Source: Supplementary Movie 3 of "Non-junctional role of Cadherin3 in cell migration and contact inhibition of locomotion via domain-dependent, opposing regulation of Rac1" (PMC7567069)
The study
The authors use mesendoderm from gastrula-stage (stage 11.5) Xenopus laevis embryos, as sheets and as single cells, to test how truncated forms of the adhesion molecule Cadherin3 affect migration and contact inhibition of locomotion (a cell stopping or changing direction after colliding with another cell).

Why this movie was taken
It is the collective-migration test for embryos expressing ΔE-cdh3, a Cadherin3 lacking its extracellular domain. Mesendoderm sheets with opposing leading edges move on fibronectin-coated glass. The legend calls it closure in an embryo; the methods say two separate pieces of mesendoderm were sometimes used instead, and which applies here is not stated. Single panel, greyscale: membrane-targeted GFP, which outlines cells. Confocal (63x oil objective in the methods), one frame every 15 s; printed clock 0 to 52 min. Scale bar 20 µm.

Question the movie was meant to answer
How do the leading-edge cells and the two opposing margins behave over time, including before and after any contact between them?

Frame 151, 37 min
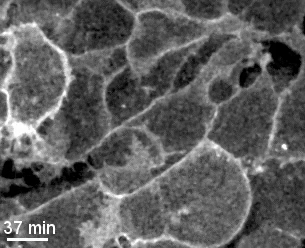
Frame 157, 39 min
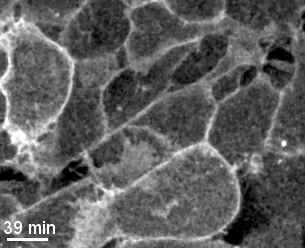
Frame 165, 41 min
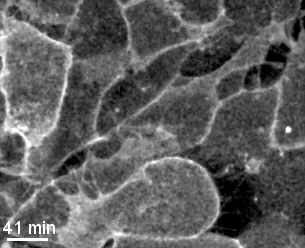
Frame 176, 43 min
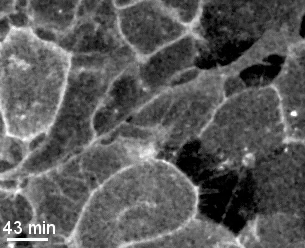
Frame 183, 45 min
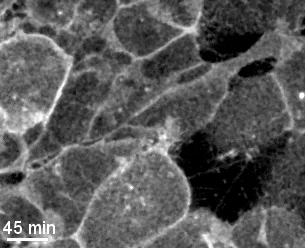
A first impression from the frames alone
A ring-like membrane body remains near a separating cell contact and breaks into bright remnants. Bright membrane clusters beside the follower's border at 37 min. By 38-43 min it is a round body about 5-6 µm across, with a hollow ring profile clearest at 41-43 min. Thin fibres run to it across the dark space. From 45 min it fragments into spots that stay near the facing cell's lower margin as the follower withdraws. The notes do not mention it. Candidates are a vesicle on retraction fibres (migrasome-like), a large engulfed vesicle, or junctional membrane torn from one cell and left on or taken up by its neighbour. The last would show how contacts fail under pull.

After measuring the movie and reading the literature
Membrane ring left where frog cells separate
In one event in one movie, as a bright frog embryo cell pulled away from its neighbours, a 5 µm ring of membrane appeared where they had been touching, stayed near the neighbours' edge for several minutes and then broke up, which resembles a known way that frog gastrula cells give up contacts.

What cannot be tested here comes first: whose membrane this is, and whether it was engulfed, need two colours and z-stacks. Repetition was tested and failed: 1 event in this movie, 0 of 3 other movies.

The bright follower shares a vertex with an upper and a right-hand neighbour. Up to frame 146 this is a clean meeting of membranes. In frames 147-153 bright clusters appear exactly there, as the follower begins to come away. By 161-172 one cluster is a closed ring, 4.9 µm across at mid-wall, though its hollow is weak in some frames. It takes the four highest scores in a whole-field ring search of this movie. Noise, saturation and repeated frames do not explain it.

Who keeps it? Over frames 163-173 the follower's edge withdraws 11 µm while the ring moves under 2 µm. So it is left behind. Later it moves 6-7 µm in the same direction as the neighbours' margin, but lags the margin (8-10 µm) and the upper cell's interior. It is therefore near or loosely attached to that edge; being inside the neighbour is not shown.

The first reader's account needs correcting. There are two bodies. An elongated remnant to the left was tethered to the follower by strands. The ring opens at 178-182, splits by 183-187 and is dim by 189, although brightness in its place rises again at 201. The spots lasting to about 51 min are mainly the elongated remnant. The long fibre at the ring leads to the lower neighbour.

By inference, this is contact membrane left behind on detachment. Order of events counts against a migrasome, and appearance in place against drifting debris, but neither is excluded; nor is a vesicle made by the neighbour alone. Against any special meaning, wild-type Movie 1 has equally ring-like bodies without separation, and another border of the same follower parted without a ring by eye.

The paper does not mention it; Fig. 2A skips from 32 to 48 min. The nearest known work is on Xenopus gastrula endoderm, where detaching rears shed contact by macropinocytosis and trans-endocytosis with vesicles up to 3 µm. What is left as new is size and that the body stays behind, once. Force, mechanism and any link to the mutant cadherin are untested.

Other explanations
1. Neighbour's own macropinosome or folded membrane (about 0.15). For: known at gastrula trailing edges; hollow. Against: wall 158-175 against neighbour body about 75, and a follower-tethered sister remnant; folding could still be bright.
2. Migrasome or footprint on fibres/glass (about 0.12). For: thin fibres, round body, and the ring lags the neighbours; migrasomes reach several µm. Against: clusters precede the gap and fibres at that site; the long fibre joins another cell; the ring moves 6-7 µm. The fixed glass spot was measured only at 192-206, not at the same time; whole-frame shifts over 149-200 were near zero, except one of 4 px sideways at 173-179.
3. Debris, free or engulfed (about 0.08). For: bright drifting bodies early in this movie and 5-7 µm bodies in Movie 1. Against: arises in place at 147-153.
4. Cross-section of a ruffle or contact pocket (about 0.05). Against: closed ring of near-constant size for several minutes.
5. Display, drift or compression artefact: excluded as sole cause; no repeated frames, 0.2% saturated pixels.

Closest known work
Nearest: PMC5589415 (opened), Xenopus vegetal endoderm. Same: membrane-GFP gastrula cells, membrane clusters and vesicles at a detaching rear, trans-endocytosis resolving leader/follower contacts (Fig. 10D, read from legend). Differs: vesicles 0.05-3 µm, taken up by the leading cell's tail, another tissue, no truncated cadherin. Left as new: only a larger body (about 5 µm), left beside the cells that the follower departs from, once, in mesendoderm expressing the mutant.
PMC3946293 (opened): VE-cadherin trans-endocytosis in endothelium; two colours, junction pieces pulled into a neighbour, not whole-cell separation.
PMC9950420 (opened): migrasomes as swellings of retraction fibres, up to several µm; differs in position and order of events.
PMC5836524 (not opened; search summary): EphB2 trans-endocytosis in cell repulsion.
PMC7956485 (not opened): trogocytosis between non-immune cells.

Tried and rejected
Whole-field ring detection in the main movie and Movie 1: weak brief hits in both; only the target was strong and persistent in the main movie, but Movie 1 had ring-like bodies without separation, one scoring 0.85, as high as the target. I did not systematically count separations without a ring; by eye the follower's upper-left border also parted (about 167-197), showing strands and no ring. Automatic follower segmentation merged ring and follower until 180 and was discarded; the edge profile is valid to about 188 and erratic after. The satellite-spot track jumped to the ring near 176 and the upper marker track stalls from about 184, so its displacement is a rough figure. Fibre row profiles were dominated by the follower border and are unused.

